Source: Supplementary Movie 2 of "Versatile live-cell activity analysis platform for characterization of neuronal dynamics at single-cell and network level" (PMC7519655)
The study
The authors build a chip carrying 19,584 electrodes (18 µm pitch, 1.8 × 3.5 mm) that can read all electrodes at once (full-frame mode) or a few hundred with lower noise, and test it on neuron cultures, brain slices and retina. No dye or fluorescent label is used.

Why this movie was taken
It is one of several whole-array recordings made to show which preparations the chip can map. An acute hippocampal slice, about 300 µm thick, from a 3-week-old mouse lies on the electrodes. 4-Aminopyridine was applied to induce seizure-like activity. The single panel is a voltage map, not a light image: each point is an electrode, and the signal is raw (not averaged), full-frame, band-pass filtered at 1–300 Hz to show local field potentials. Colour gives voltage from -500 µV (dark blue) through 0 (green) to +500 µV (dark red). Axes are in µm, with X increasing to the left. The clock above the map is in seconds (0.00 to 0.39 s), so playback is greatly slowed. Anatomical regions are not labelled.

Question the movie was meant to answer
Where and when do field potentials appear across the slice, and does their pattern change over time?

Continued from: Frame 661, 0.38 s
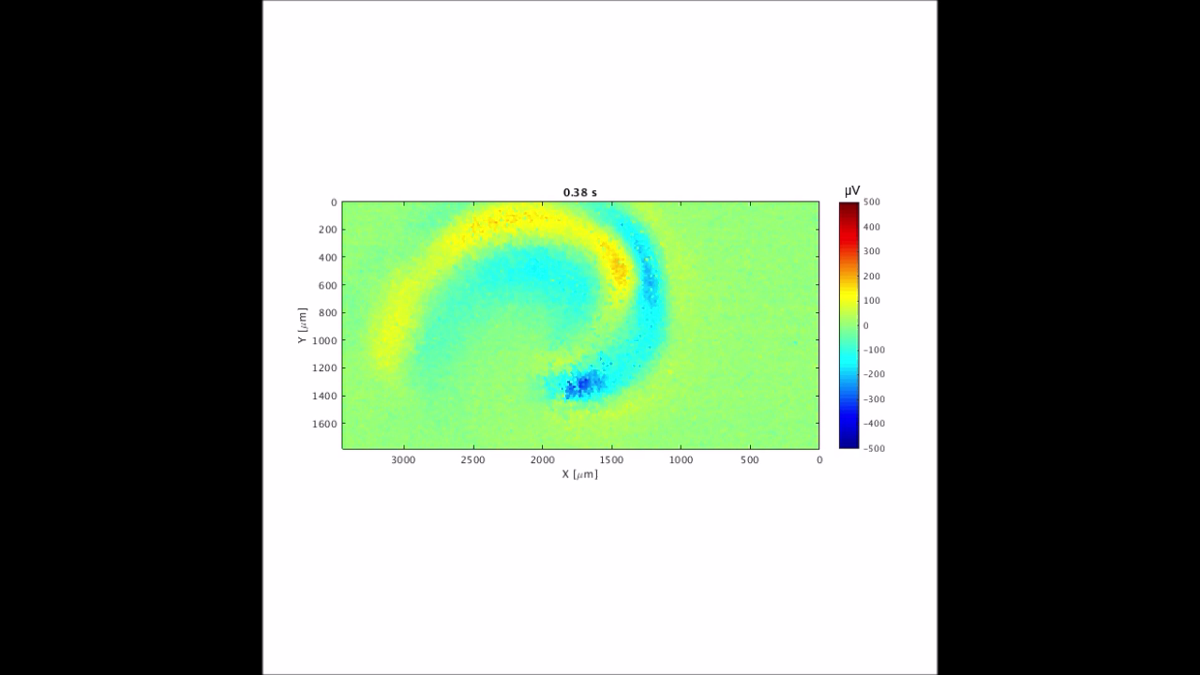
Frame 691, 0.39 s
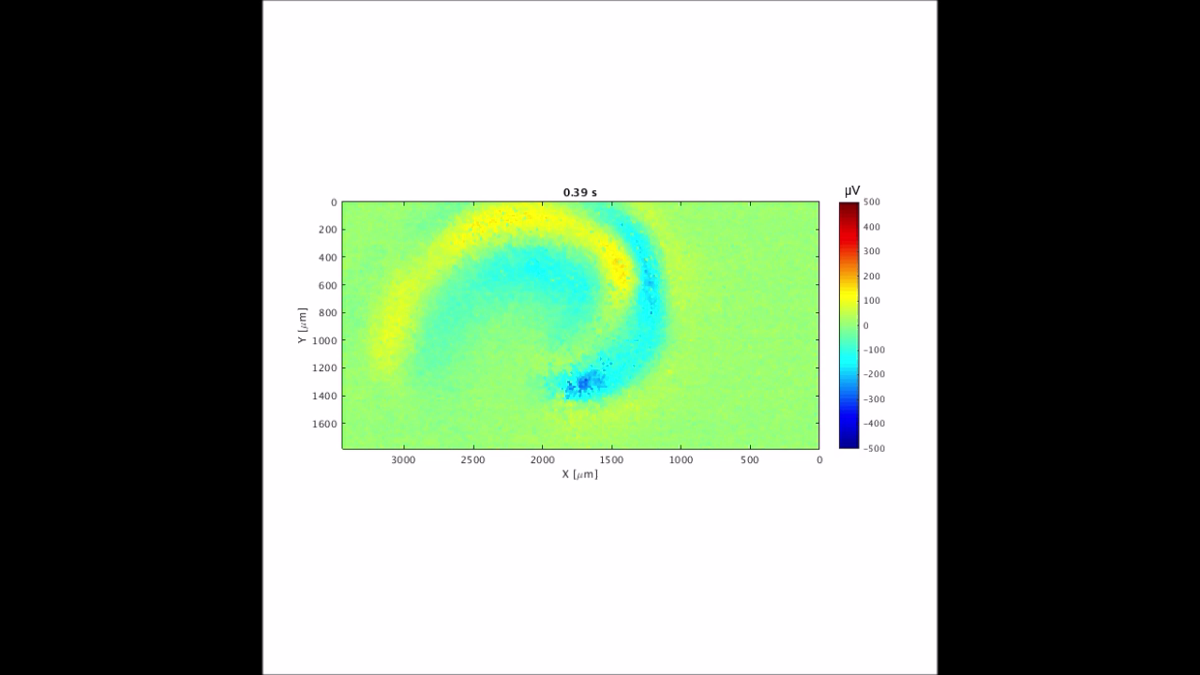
The slice keeps recovering, and no third discharge has started by 0.39 s. Over about 17 ms the sink at the presumed hilar end of CA3 eases from about −300 to −260 µV without moving, and the bend's inner source and outer sink each shrink by roughly a tenth. No layer reverses and no new tissue joins. Fields fading in place fit slow post-discharge currents, such as inhibition or afterhyperpolarising K⁺ current, running down without fresh synchronous firing. A 1 Hz filter rebound would fade in place at about this pace too, so these layers cannot separate the two. The negative band at the base of the bend, near −120 µV, does not fade, so recovery is not uniform.

The inner field stays near −100 µV and the presumed distal CA1 source just under +100 µV, so the network has not returned to its starting silence. Both discharges have run from the presumed CA3 into CA1, but the second began at the hilar end rather than the bend. The path was largely shared while the leading site changed, so local excitability and recovery probably help decide where a discharge begins.

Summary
Pyramidal cells in the hippocampus lie in parallel, so synchronous synaptic currents create paired negative and positive fields along the cell layers. 4-Aminopyridine blocks K⁺ channels and boosts transmitter release, favouring synchronous discharge. The slice was quiet until about 0.10 s, when a faint field appeared along the arc; by 0.12 s its bend, presumed CA3, dominated. Around 0.13 s the bend passed the ±500 µV scale and reversed repeatedly within about 10 ms, probably alternating population firing with dendritic excitation. The discharge travelled along the longer limb, presumed CA1, at roughly 0.1 m/s, stalled in presumed distal CA1 or subiculum by 0.15 s, and decayed in place from 0.16 s, lasting longest in presumed CA3. By 0.24 s a second discharge had begun at the presumed hilar end of CA3; it swept through the bend and crossed the limb in repeated volleys by about 0.27 s, with a weaker layered phase. By 0.32 s the layers were inverting, probably through inhibition, K⁺ currents or filter rebound. The hilar end reactivated, but no third discharge followed by 0.39 s, nor in the rest of the film, which fades slowly to 0.69 s.

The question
The movie answers this well for place and timing. Fields appear in a curved, layered band while tissue beyond it stays near zero (0.13 s), and the band rearranges as the front reaches the far limb (0.16 s). A second event moves from the hilar end through the bend (0.26 s), and weaker, largely inverted layers remain (0.39 s). Four things stay open. The regions are inferred from shape, although the direction fits the CA3-to-CA1 spread the authors describe. The first event's faint start spans much of the arc, so its trigger is uncertain. Clipping hides peak sizes, and maps about 1.7 ms apart blur the fastest reversals. With two events in one slice, typical behaviour is unknown.

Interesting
1. The leading site changes. The bend led the first discharge; the hilar end led the second only about 0.1 s later, then reactivated without spreading. Separate CA3 bursts in disinhibited slices usually lie 1–10 s apart (PMC3884140), so this may be an after-discharge. Local excitability and recovery may set where it begins. I am confident of the order, less of the cause. Recording many events, then focally blocking glutamate receptors or cutting off the dentate gyrus, would test this.

2. The bend reverses polarity several times within about 10 ms, and in the second discharge the limb's sink also fades and returns behind the front. CA3 cells may fire successive synchronous volleys that CA1 follows. I am confident of the reversals, moderately of the firing, and not of the interval, because it is close to the movie's map rate. Spike-band data from the same electrodes, current source density aligned to stained cell layers, and a GABA-A blocker would separate firing from inhibition.

3. The first discharge's front stalls while remaining separate from the main sink (0.15–0.16 s). A change in cell layout or connectivity at the CA1–subiculum border could explain it. I am confident of the gap but unsure of the border. Post-recording histology and stimulating CA1 on either side would test this.

